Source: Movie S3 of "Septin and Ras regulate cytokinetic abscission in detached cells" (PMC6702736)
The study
The authors ask how loss of attachment to a surface affects the last steps of cell division and the following cell cycle. They compare human BJ fibroblasts (hTERT-immortalised, non-transformed) with BJ cells expressing SV40 large T antigen, with or without oncogenic HRas.

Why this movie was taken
It shows the non-transformed BJ cells, without large T or mutant Ras, in the non-adherent condition. Mitotic cells were collected by shake-off and filmed in ultra-low attachment wells; the methods state that the medium for non-adherent imaging contained 1.2% methylcellulose. It is a single-panel, greyscale, transmitted-light time-lapse (phase contrast according to the methods; the paper calls the related stills bright field). No fluorescent marker is described, so nuclei and DNA are not labelled. The printed clock runs from about 0:03 to 23:48 (h:min), with 96 frames, about 15 min apart. Scale bar 5 µm.

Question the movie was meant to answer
What happens to the shape of a mitotic BJ cell held without attachment over about a day, and does any furrow between its two halves change over time?

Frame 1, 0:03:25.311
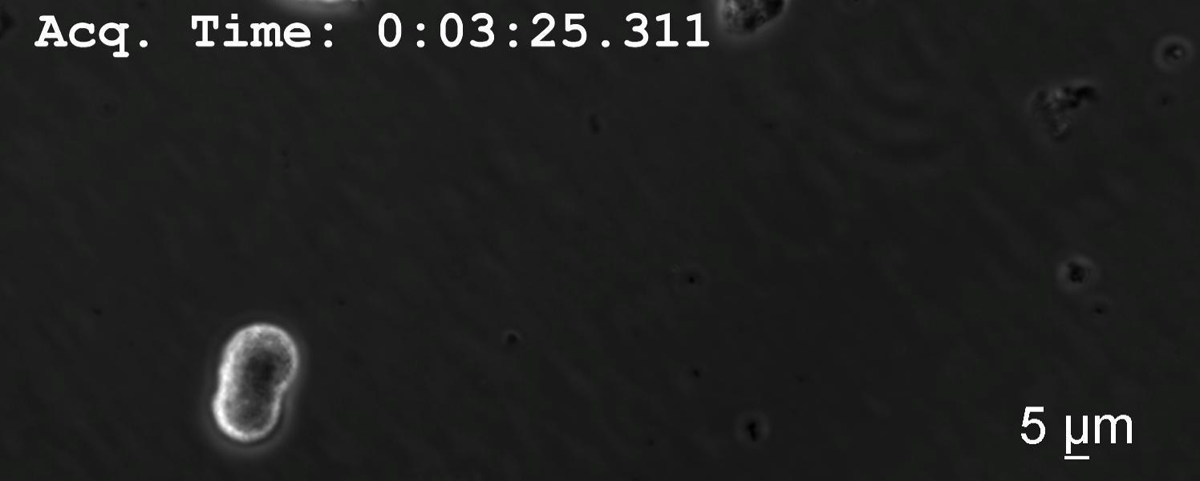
This BJ fibroblast has left metaphase and started cytokinesis: it has elongated to roughly 25 µm and carries a shallow waist between two rounded lobes, with no complete separation visible. The waist is indented more on one flank than the other, so the furrow is probably ingressing asymmetrically. Late anaphase or early telophase fits this shape, but the DNA is unlabelled, so chromosome segregation is inferred. A furrow already regressing cannot be excluded from one frame.

Normally, the anaphase spindle activates RhoA at the equator, and formin-built actin and myosin II form a ring that pulls the membrane inward while the stiff polar cortex holds its shape. The ring narrows to an intercellular bridge around the midbody, which ESCRT-III later cuts. In adherent fibroblasts, integrin signalling through FAK and Src is needed for midbody CEP55 to recruit ALIX and TSG101, and so ESCRT-III (PMC5058720). The daughters also respread and pull the bridge tight.

Here the fibroblast floats in methylcellulose above an ultra-low attachment surface, so both that signal and that traction should be missing. The ring itself may not need them: in earlier work, BJ cells ingressed their furrows without attachment but did not finish (PMC5058720). The experiment asks whether this furrow deepens, stalls or relaxes; relaxation would suggest a single binucleate cell, although the nuclei could not be confirmed here. The bright phase halo reflects the thick, rounded body of an unspread cell.

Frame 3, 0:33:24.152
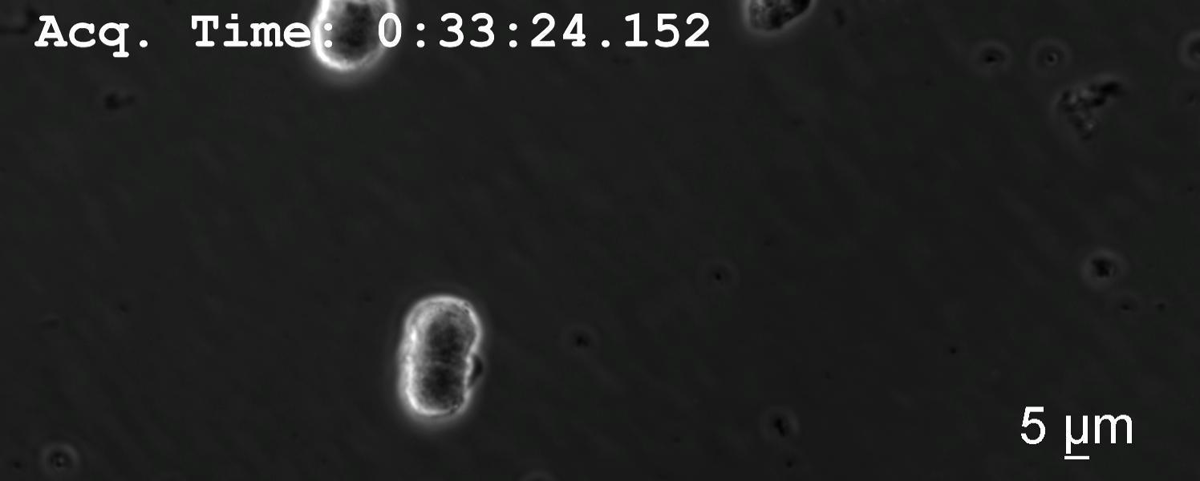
The fibroblast has not pinched into two well-separated daughters after another 30 minutes. Adherent mammalian cells usually finish furrow ingression within roughly 10 to 20 minutes, so this shape fits slow or stalled ingression. The cell still measures about 25 µm end to end, with only a shallow waist. However, a faint transverse line now divides its darker interior, so two daughters pressed together across a new membrane boundary remain possible. Without a membrane or DNA label, that line could equally be a shallow furrow crossing the upper surface.

A small dark body has appeared beside the waist. It is as dark as the free specks in the medium, whereas a bleb filled with clear cytoplasm should look pale, so debris touching the cell is the likelier reading. The cell drifted and turned much more than nearby debris, consistent with no firm anchorage. The deeper notch also switched flanks, so the lopsided furrow noted earlier may partly reflect viewing angle as the cell rolls. Furrow regression is not established.

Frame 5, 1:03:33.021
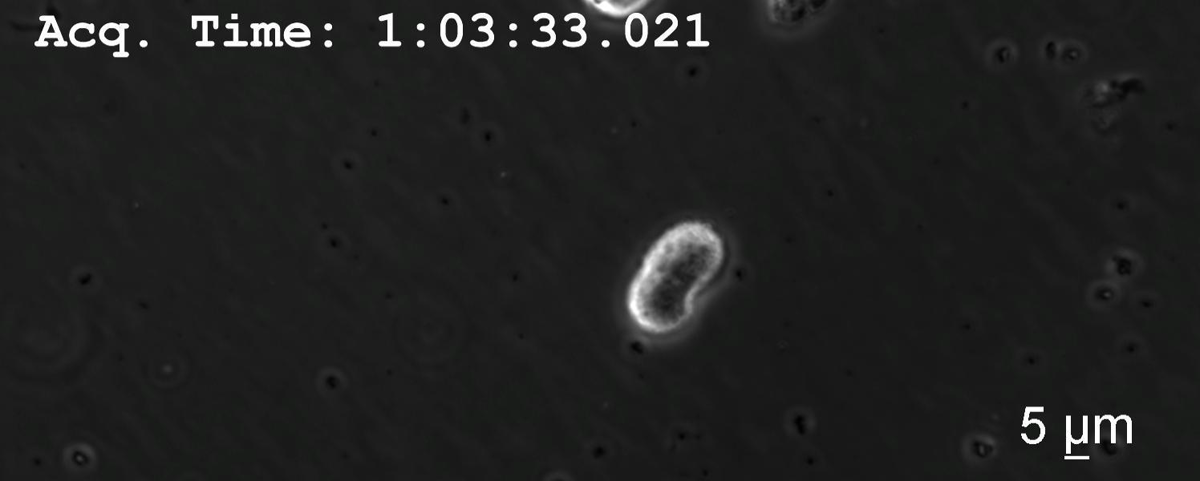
The fibroblast keeps its two-lobed form but shows no progress toward separated daughters an hour into the recording. About midway through this interval, it was a clear peanut with a notch on each flank. Now it is bean-shaped, with one notch and a smoother opposite side, while its length stays near 25 µm. As it also drifted and rotated, this change could reflect the view of an uneven waist, or the furrow beginning to relax on one side. Regression is not yet established.

The faint transverse line is no longer evident, and dark cytoplasm appears continuous through the waist. This weakens the idea of a complete membrane boundary, although a thin partition or midbody bridge could be hidden in such a thick cell. The dark body beside the waist has also gone, as expected of passing debris.

In earlier work, furrows of unattached BJ cells narrowed to about 5 µm within an hour and then stopped, with CEP55 already at the midbody (PMC5058720). This outline is much wider. Either this ring has stalled early, or the furrow is deeper than it looks because the two halves press together: in many suspended cell lines, undivided daughters quickly form one elongated body in which a midbody is hard to see (PMC3741384).

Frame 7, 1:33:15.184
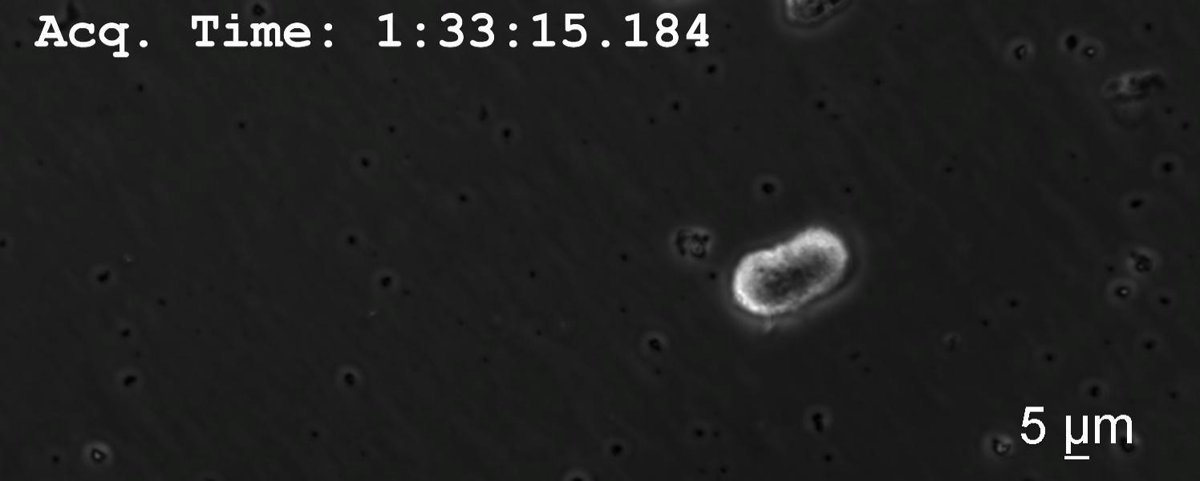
The fibroblast still holds a waist without separating or rounding into one sphere, so the furrow is persisting rather than clearly deepening or relaxing. Partway through this interval it was again a peanut about 25 µm long, indented on both flanks with faint lines crossing the waist. Now it is a bean with one notch and a nearly smooth opposite side. Because the same two outlines keep alternating as the unanchored cell turns, an uneven furrow seen from different angles explains them better than steady one-sided regression.

The line's return means its earlier disappearance was weak evidence against a membrane boundary. It could be furrow folds on the upper surface or a partition between closely pressed daughters.

Probably, equatorial actomyosin, or a midbody already formed inside, is holding the waist against cortical tension and cytoplasmic pressure, which would otherwise round the cell up. Neither structure is visible here.

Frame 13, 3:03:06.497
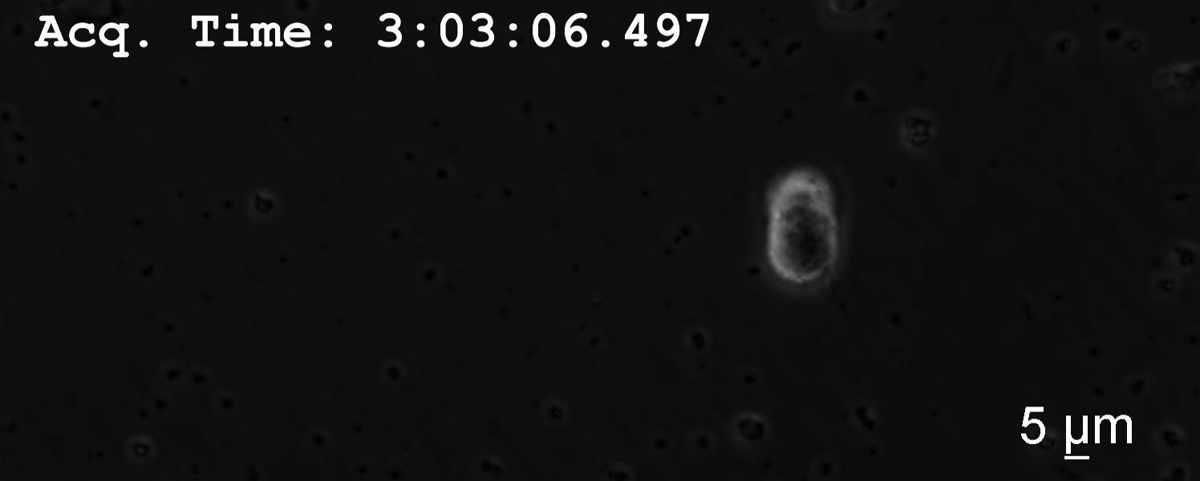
The fibroblast still has a waist but has not separated nearly three hours after late anaphase or early telophase. The indentation was clearest around 2:18 and still evident on one flank at 2:48, so the furrow had not steadily relaxed. The waist stayed roughly 10-12 µm across, wider than the furrow of about 5 µm reported for unattached BJ cells after one to two hours (PMC5058720), although closely pressed daughters could hide a narrower bridge. In that setting the midbody proteins Aurora B, MKLP1 and CEP55 have gone by three hours while septin-7 stays along the furrow (PMC5823655), so any furrow held here need not depend on a midbody.

The cell now looks like a smoother capsule, still about 25 µm long, with a darker lobe ending in a curved edge against a paler one. As it has been turning, one lobe has probably tilted out of focus and partly overlaps the other. This view, dimmed overall, is poor evidence for regression.

A fine projection recurs near one lobe. Because blebs usually retract within minutes, it is more likely a retraction-fibre remnant or adhering debris.

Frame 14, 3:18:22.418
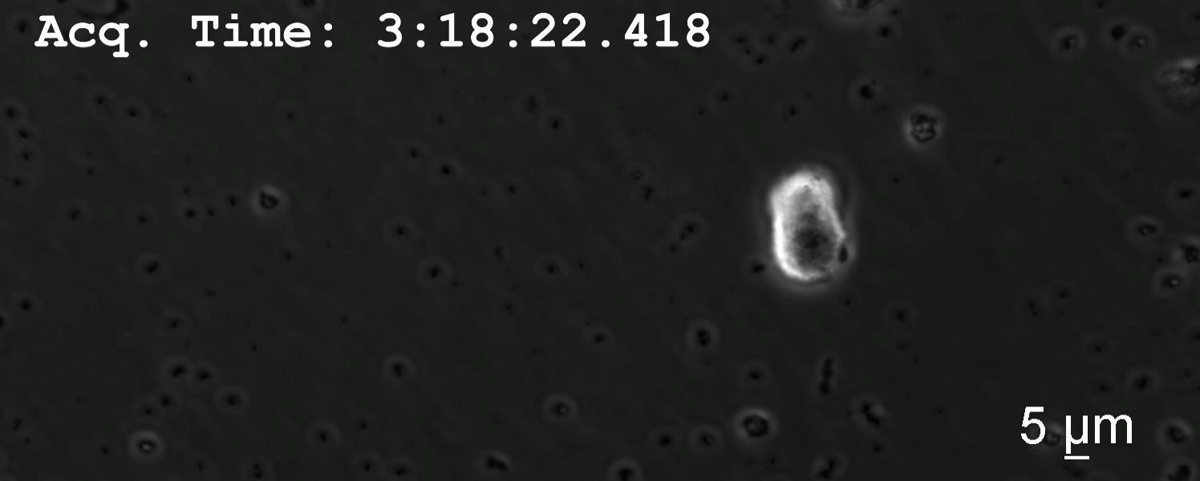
The fibroblast remains one elongated body, about 24 µm long, with neither two separated daughters nor a sphere. Its outline is now closer to a pear: one end is broader, the other narrower, with only a shallow concavity on one flank and a faint dent opposite. The darker interior tapers into the narrow end with no transverse line, which favours continuous cytoplasm but cannot exclude a tilted partition.

The long axis barely turned this time, so in-plane rotation does not explain the weak waist; rolling about that axis still could. A furrow losing contractile tension, as RhoA activity declines after mitotic exit, would look similar, but one interval is not enough to call regression.

A dark oval body about 2 µm long now sits against the broad lobe. It matches the free debris in size and darkness, so captured debris is more likely than a new bleb.

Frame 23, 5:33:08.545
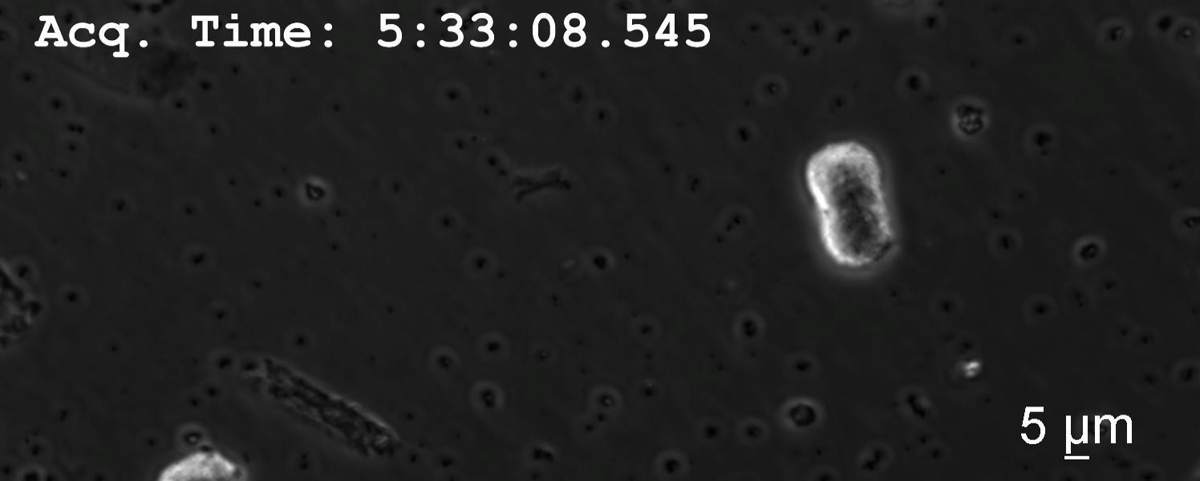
The fibroblast remains a single two-lobed body five and a half hours into the recording, neither separating nor relaxing into a sphere. The pear shape in the last note was not the start of steady regression: the cell lengthened from about 24 to 26 µm, and a shallow waist became clear again on one flank, with a weaker dent opposite. Tilt or rolling probably explains that short view.

The cell rocked rather than lay still: its long axis held within about 20 degrees until 5:03, swung by roughly 35 degrees at 5:18, and was back by 5:33. Its body stayed in nearly the same place among the surrounding debris, so it has probably settled in the viscous medium without being gripped. It still shows no lamellipodia or flattening, so nothing suggests spreading that could pull the lobes apart.

Dark cytoplasm mostly runs through the waist, which favours incomplete ingression, though a partition remains possible. Persistence this long after mitotic exit suggests a stable equatorial scaffold rather than active constriction. Septins are a good candidate, since septin-7 remains at the furrow of suspended BJ cells after the midbody proteins have gone (PMC5823655). The dark body beside one lobe kept its place among the free specks while the cell rocked, so it is debris lying against the cell, not a bleb.

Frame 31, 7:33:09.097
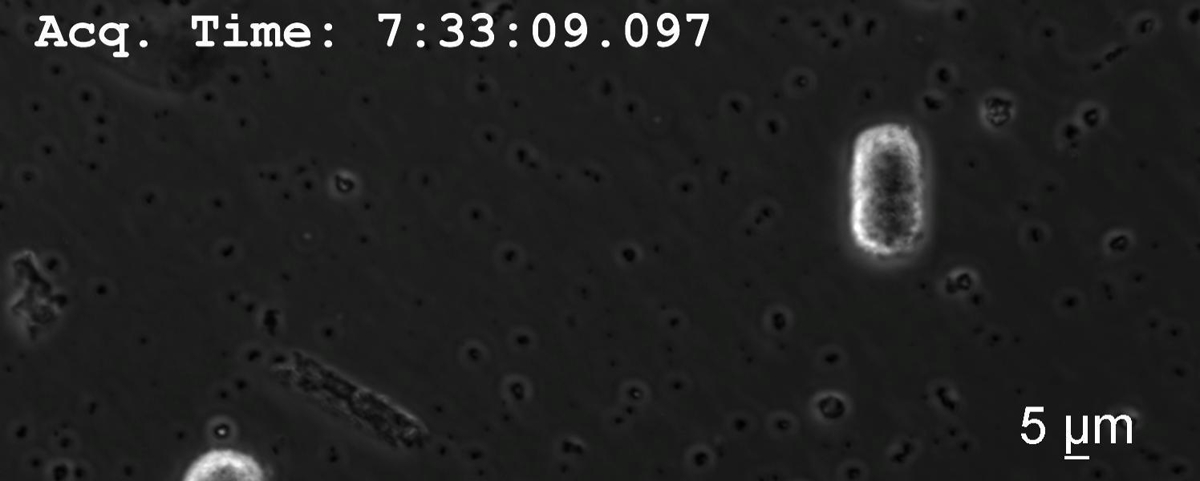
The fibroblast now shows its weakest constriction of this interval: the sides are nearly parallel, with only a faint dent on one flank. The waist itself is hardly wider than two hours ago, about 13 µm at the outer edge both times, so the smoother outline comes mainly from weaker notches. The cell is about 26-28 µm long, so any furrow relaxation has not rounded it.

The indentation did not fade steadily: the cell was distinctly bean-shaped at 6:18, stepped at 6:33, then progressively smoother. Its long axis also swung back and forth through about 30 degrees. The dark body kept its place among the free debris through this rocking, so it says nothing about whether the cell rolled, and rolling can explain why the main notch switched sides.

At 6:03 one or two faint transverse lines crossed the interior near the waist, as they did in the first two hours; now no clear dividing line is visible. Their recurrence fits surface folds in the furrow or a partition seen only at some angles, and the smooth view alone does not show continuous cytoplasm. A similar view at 3:03 proved temporary. Probably, equatorial tension is low and the cortex is remodelling slowly.

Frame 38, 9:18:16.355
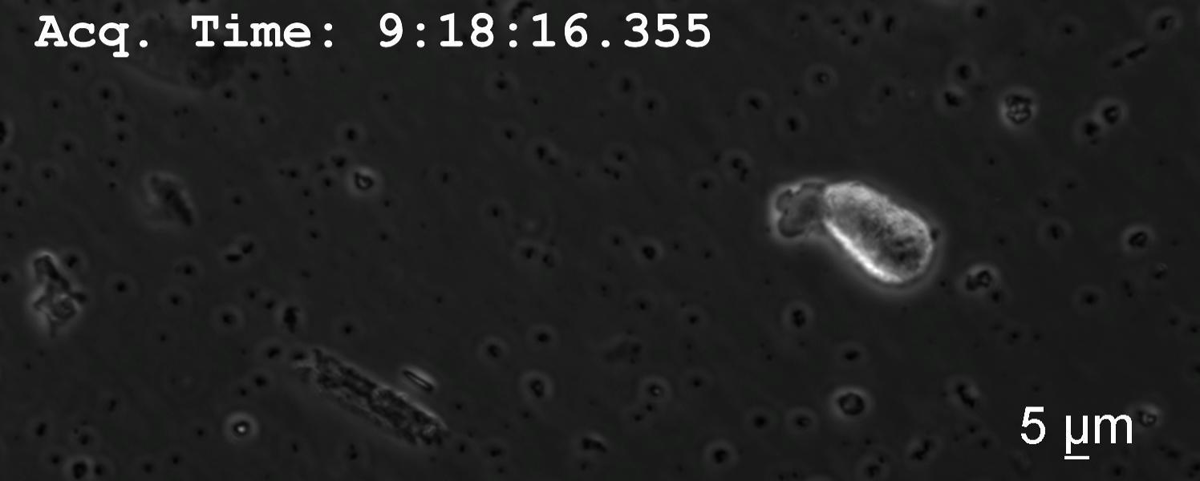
The fibroblast has pushed a large, pale protrusion from the pole of one lobe, away from the waist. It was absent at 8:18 and by 8:33 was a smooth sphere about 8 µm across; it swelled to roughly 10 µm by 9:03, then became lobed and crinkled by 9:18.

This probably began as a giant bleb: pressurised cytoplasm bulged out membrane that had torn from its cortex or lost cortical support, while coarse organelles mostly stayed behind. It inflated within one 15-minute interval but then persisted and grew slowly for another half hour, far longer than ordinary blebs, which cycle within minutes. The lobing could be a patchy returning actomyosin cortex, secondary blebs or early ruffling. Early cell damage is also possible, although the granular body remains phase-bright.

The waist reappeared clearly at 7:48, so the smooth view at 7:33 was again temporary, and it was still plain beside the new bleb at 8:48. It has since weakened to a nearly smooth oval, consistent with furrow relaxation, but turning could hide a notch. The bleb is not a daughter separating.

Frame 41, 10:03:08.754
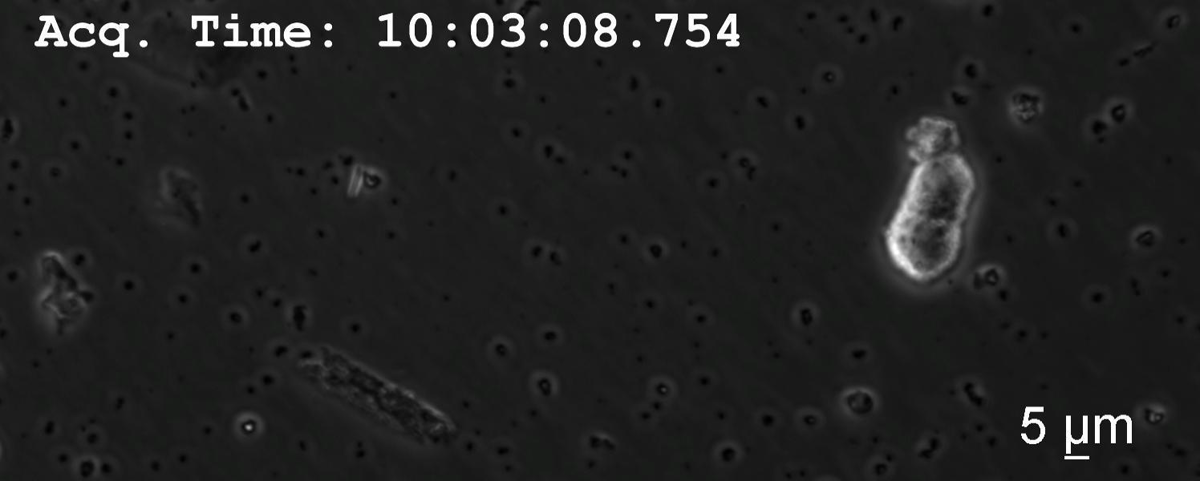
The fibroblast is restructuring the polar protrusion rather than quickly withdrawing it. The outgrowth lost its pale, simple look by 9:33, became granular with dark spots and a ragged fringe by 9:48, and is now a slightly smaller knobbly cluster, about 10 µm across and joined by a narrowed neck. Probably, actomyosin has reassembled under the bleb membrane and is contracting it in patches, while organelles or cytoplasmic granules move in; small secondary blebs would add to the knobbly surface. Localised damage remains possible, but the main body stays phase-bright and intact.

The two-lobed waist has returned on the main body, now about 27 µm long, so the smooth oval at 9:18 was again no proof of furrow regression. A faint pale mark crosses the waist, but debris probably overlaps there: the dark body, which stayed put among the free specks while the cell moved off it and back, now lies at the waist.

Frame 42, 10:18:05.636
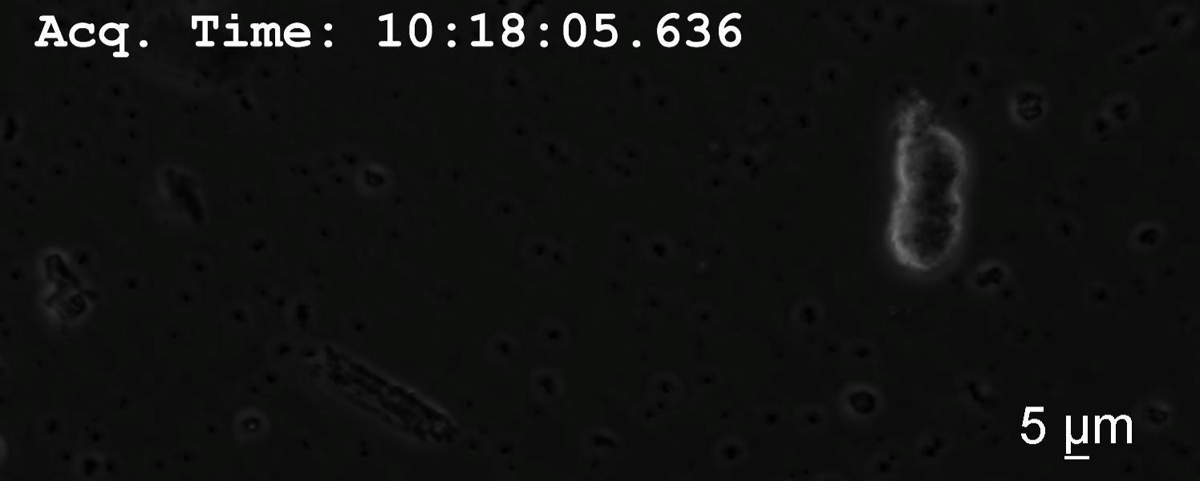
The fibroblast shows its waist plainly again, with a notch on both flanks between two nearly equal lobes, so the equatorial constriction has outlasted the polar outgrowth more than ten hours into the recording. The waist is about 11-12 µm across against lobes of roughly 14 µm, much as it was hours ago, and the body is about 29 µm long. Because the cell also swung by some 15 degrees, a fuller side view explains the sharper notches at least as well as renewed constriction. The pale mark across the waist is no longer distinct and dark cytoplasm seems to run through, but the dimmer, softer image could hide a partition.

The outgrowth now looks narrower, about 7 µm, and fuzzy, and sits at one shoulder of its lobe. Probably it is being partly withdrawn by actomyosin contraction; tilt or defocus could also shrink it, and fragmentation cannot be excluded. The main body remains intact, which argues against general cell breakdown.

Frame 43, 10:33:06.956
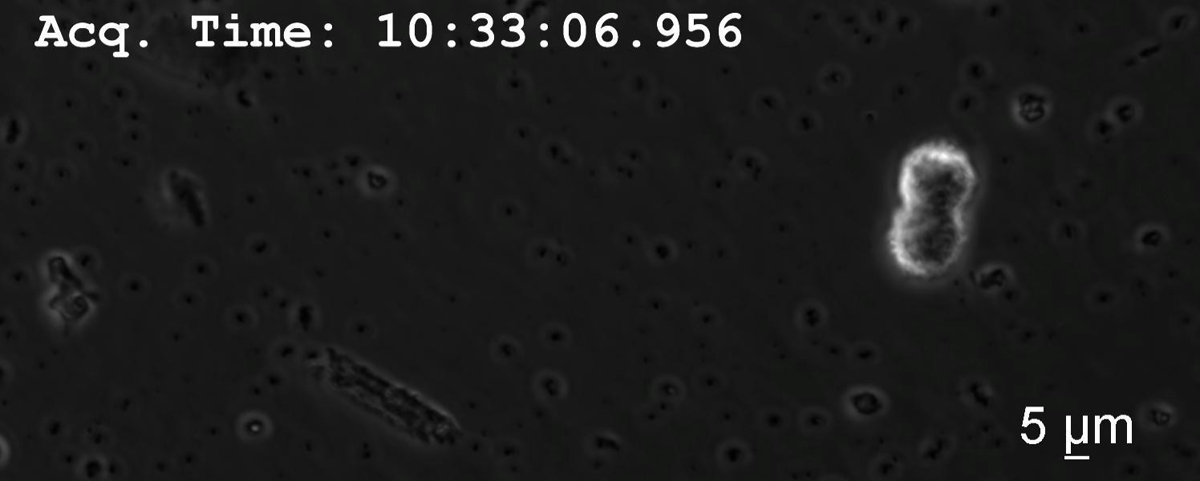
The fibroblast has lost its distinct polar outgrowth within 15 minutes, probably by pulling it back into the lobe. That pole is now a smooth dome with a fine fringe, and the lobe is slightly broader, at about 14 µm. Actomyosin contraction under the bleb membrane would return cytoplasm to the lobe and gather excess membrane into small folds, microvilli or blebs. The other lobe is fringed too, so sharper focus or wider cortical ruffling contributes. No released fragment is visible nearby, which weakens my fragmentation suggestion, though the remnant could be tilted over or under the cell.

The waist stands out with notches on both flanks, while the body has shortened to about 27 µm. It is no narrower, within error, than 15 minutes earlier, and close to the width seen around three hours, so broader lobes and better focus explain its clarity and renewed equatorial contraction is not needed. Dark cytoplasm still appears to run through, with no separation. At ten and a half hours, the furrow has neither completed nor regressed.

